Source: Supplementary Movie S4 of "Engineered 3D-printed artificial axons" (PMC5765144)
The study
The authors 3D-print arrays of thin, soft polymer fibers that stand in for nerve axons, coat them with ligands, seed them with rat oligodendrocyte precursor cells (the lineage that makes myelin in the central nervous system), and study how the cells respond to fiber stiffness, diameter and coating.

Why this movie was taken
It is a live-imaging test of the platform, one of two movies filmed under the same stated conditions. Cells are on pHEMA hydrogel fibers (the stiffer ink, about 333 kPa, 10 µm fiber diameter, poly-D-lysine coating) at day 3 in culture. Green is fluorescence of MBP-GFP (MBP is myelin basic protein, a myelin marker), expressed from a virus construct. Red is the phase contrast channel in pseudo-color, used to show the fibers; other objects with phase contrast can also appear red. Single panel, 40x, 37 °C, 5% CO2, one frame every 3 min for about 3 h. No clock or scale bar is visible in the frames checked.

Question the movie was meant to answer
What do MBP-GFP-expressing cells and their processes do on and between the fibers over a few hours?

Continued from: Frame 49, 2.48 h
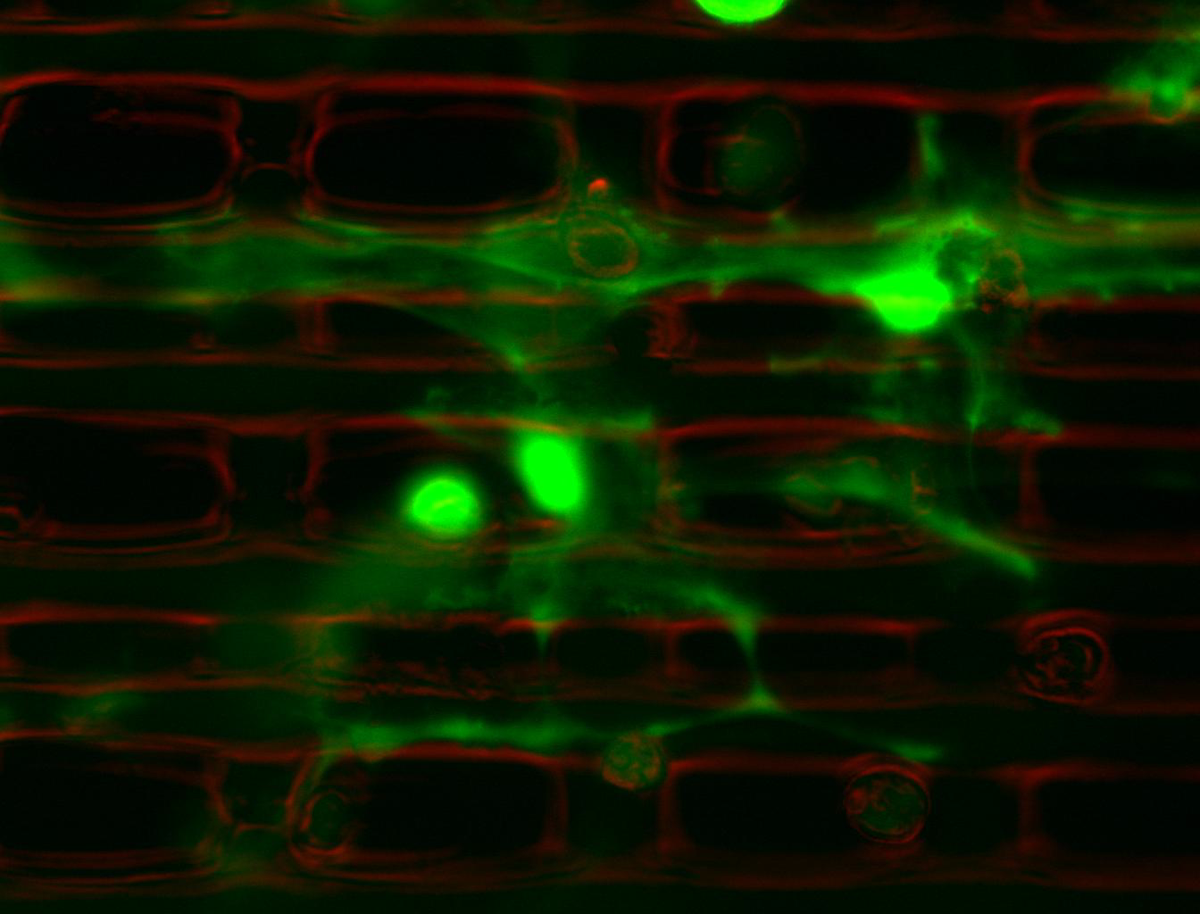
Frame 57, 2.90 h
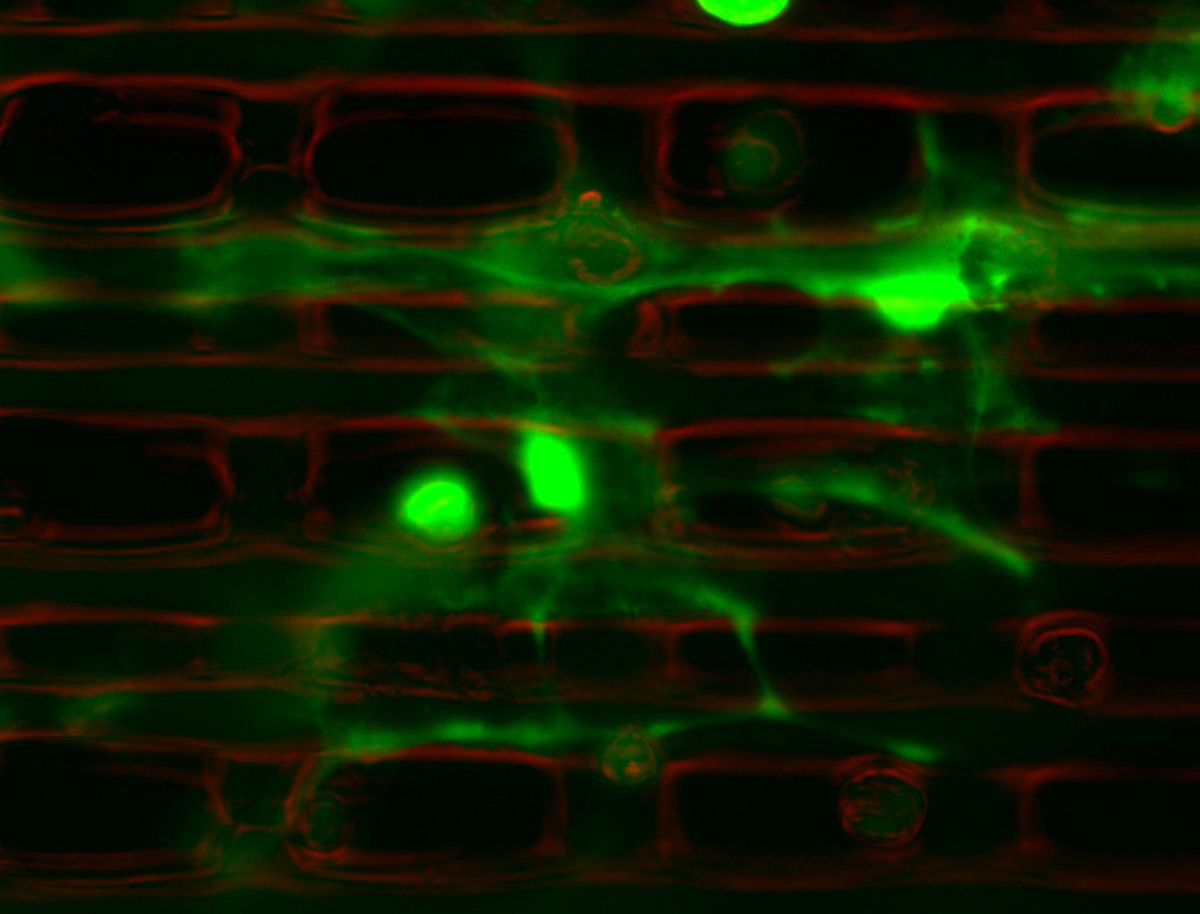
The upper cell now extends toward the debris beside it while its newest search stays stalled. Its soma flattens further along the fiber and its margin advances by about 5 µm toward the dark body. The neighbouring granules lose their compact form within a single three-minute step near 2.7 h, as a GFP point inside the rim brightens. Oligodendrocyte precursors take up pieces of axon in mouse cortex (PMC9889886), but folded membrane or ruffles pressed against the debris would look the same here. The cross-strut process gains no length: its tip narrows while its base widens into a thin web, so it may be losing drive or waiting for a firmer hold.

The sheet between the long band and the central cell shifts rather than disappearing. Its margin facing the upper cell's soma draws back by roughly 2-3 µm near the band, while thin membrane spreads out on the opposite side. The central cell's Y junction keeps sliding and its stem straightens without letting go, and the neighbouring fork's thread thickens again. The small cell's tip draws back a little more. The fiber-aligned band has lasted, but so have several stretched cross-fiber strands; wrapping remains unresolved.

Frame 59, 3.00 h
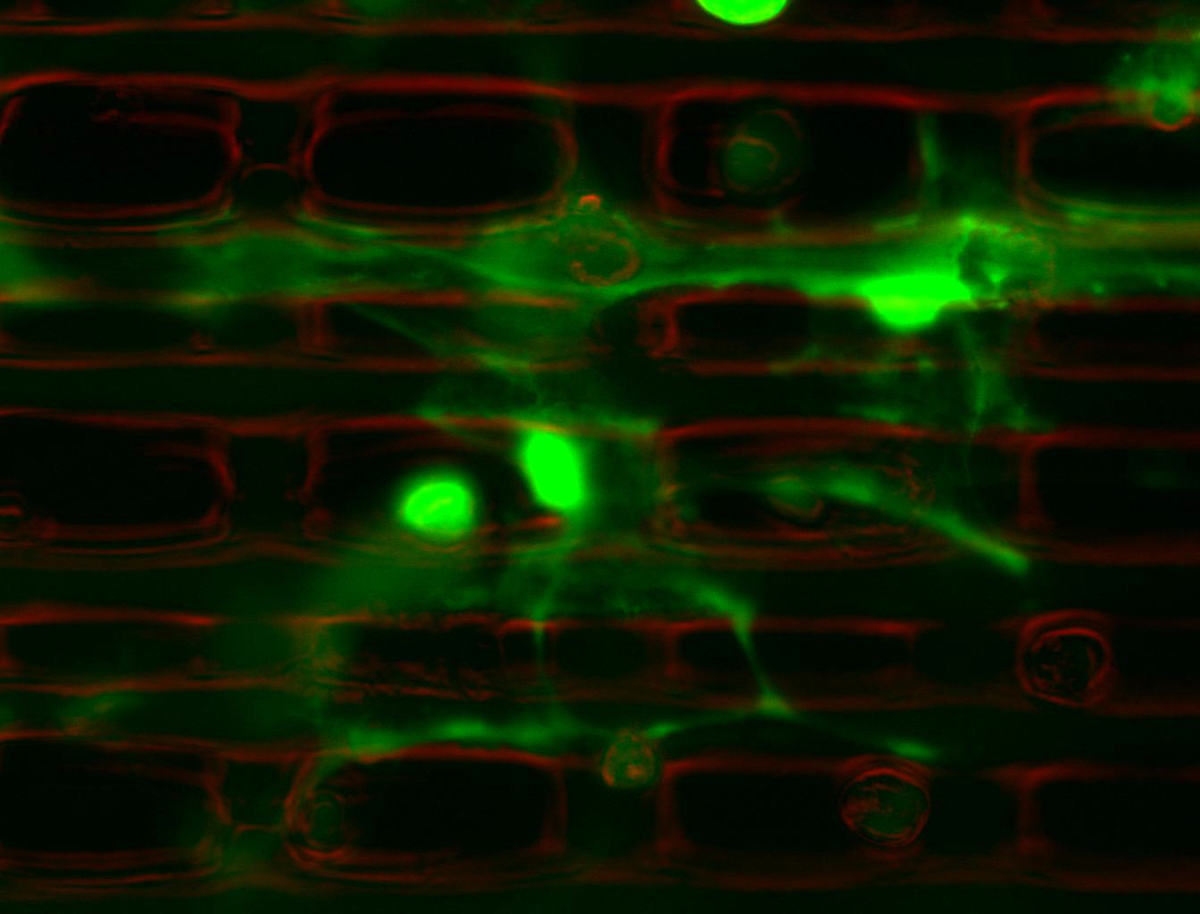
The cells are mostly holding their contacts over these six minutes, with small continuing shifts in tension. Beneath the upper cell's long band, the smoothly curved margin of the sheet facing that cell's soma barely moves, by less than about 0.5 µm. On its other side thin membrane continues to spread outward as the oblique strand slides a little along the band. An inward-curved free edge is typical of membrane under tension, so the sheet is probably being shifted between its anchors, though focus may contribute.

The upper cell's soma margin falls back slightly from the debris while its membrane stays against the rim, and the bright points there dim. Neither this nor the preceding advance establishes engulfment.

The cross-strut process and the central cell's Y junction hold, the fork beside it stays continuous, and the small cell's tip draws back slightly. The movie therefore ends with a persistent fiber-aligned band and more changeable cross-fiber membrane, some of it stretched to fine threads without parting. It shows exploration and contact remodelling, but not wrapping or myelin formation.

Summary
Oligodendrocyte-lineage cells anchor membrane on a support and use fine, probably actin-driven processes to test others, with tension reshaping the contacts between them. Here, labelled cells on stiff inert fibers were already spread at 0.00 h. The upper cell kept a band of membrane along the fiber direction throughout, while cross-fiber membrane was re-sorted. By 0.57 h one of its branches had drawn apart from a small labelled cell, but a fine thread still joined them and stayed visible for most of the movie. The small cell re-spread and by 1.66 h had a straight process over the neighbouring fiber; this stalled and drew back slightly after 2.07 h. The central cell's membrane node slid along and across a gap, becoming a stretched Y-shaped junction by 2.48 h. Its neighbouring fork thinned to a thread by 1.66 h, slid back beneath the soma without breaking, and was thicker again by 3.00 h. The central soma and its bright neighbour became more compact. The upper cell started a new process along a scaffold strut just before 2 h, which stopped lengthening by about 2.3 h. By 3.00 h, the sheet beneath the band had drawn back on one side and spread on the other.

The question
MBP-GFP-expressing cells hold main attachments while extending, shortening and pulling on processes between fibers. The movie answers this partly. The persistent band is clear from 0.00 to 3.00 h. A contact drawn out into a thread shows between 0.00 and 0.57 h, small-cell extension between 0.57 and 1.66 h, fork thinning by 1.66 h, and the new strut process and Y junction at 2.48 and 3.00 h. Several cross-fiber strands lasted too, so persistence is not exclusive to fiber-aligned membrane. The authors present the movie as differentiation and wrapping, but a few cells, one focal plane and three hours cannot establish general rates, fiber preference, wrapping or myelin. Diffuse haze rises throughout, even over empty gaps, so overall brightening does not report MBP expression. Retraction could also include focus changes or light stress.

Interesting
1. The small cell began to extend as a neighbour's branch drew back to a thread (about 0.4-1.66 h). Loosening the contact may free it to protrude. Confidence is low: this is one sequence, the thread was never clearly cut, and coincidence is possible. Severing such branches by laser in many pairs, with sham cuts beside them, would test it.

2. The central cell's node became a sliding Y junction (0.57-3.00 h) while a nearby fork thinned to a thread and later thickened, and neither visibly parted. Thin threads may preserve a contact so that membrane can return to it. Confidence is high that they stayed joined in these frames, moderate for tension and low for refilling, because focus could alter apparent thickness. Recoil after laser cutting, myosin inhibition with blebbistatin and a membrane dye in confocal stacks would test it, ideally across fiber stiffnesses.

3. The upper cell's membrane brightened around a granular body between 2.07 and 2.48 h, and the neighbouring granules dispersed near 2.7 h. The cell may be clearing debris, but confidence is low because draping looks the same. Confocal stacks with a membrane dye, plus pH-sensitive labelled debris and a lysosome marker, would distinguish uptake from contact.

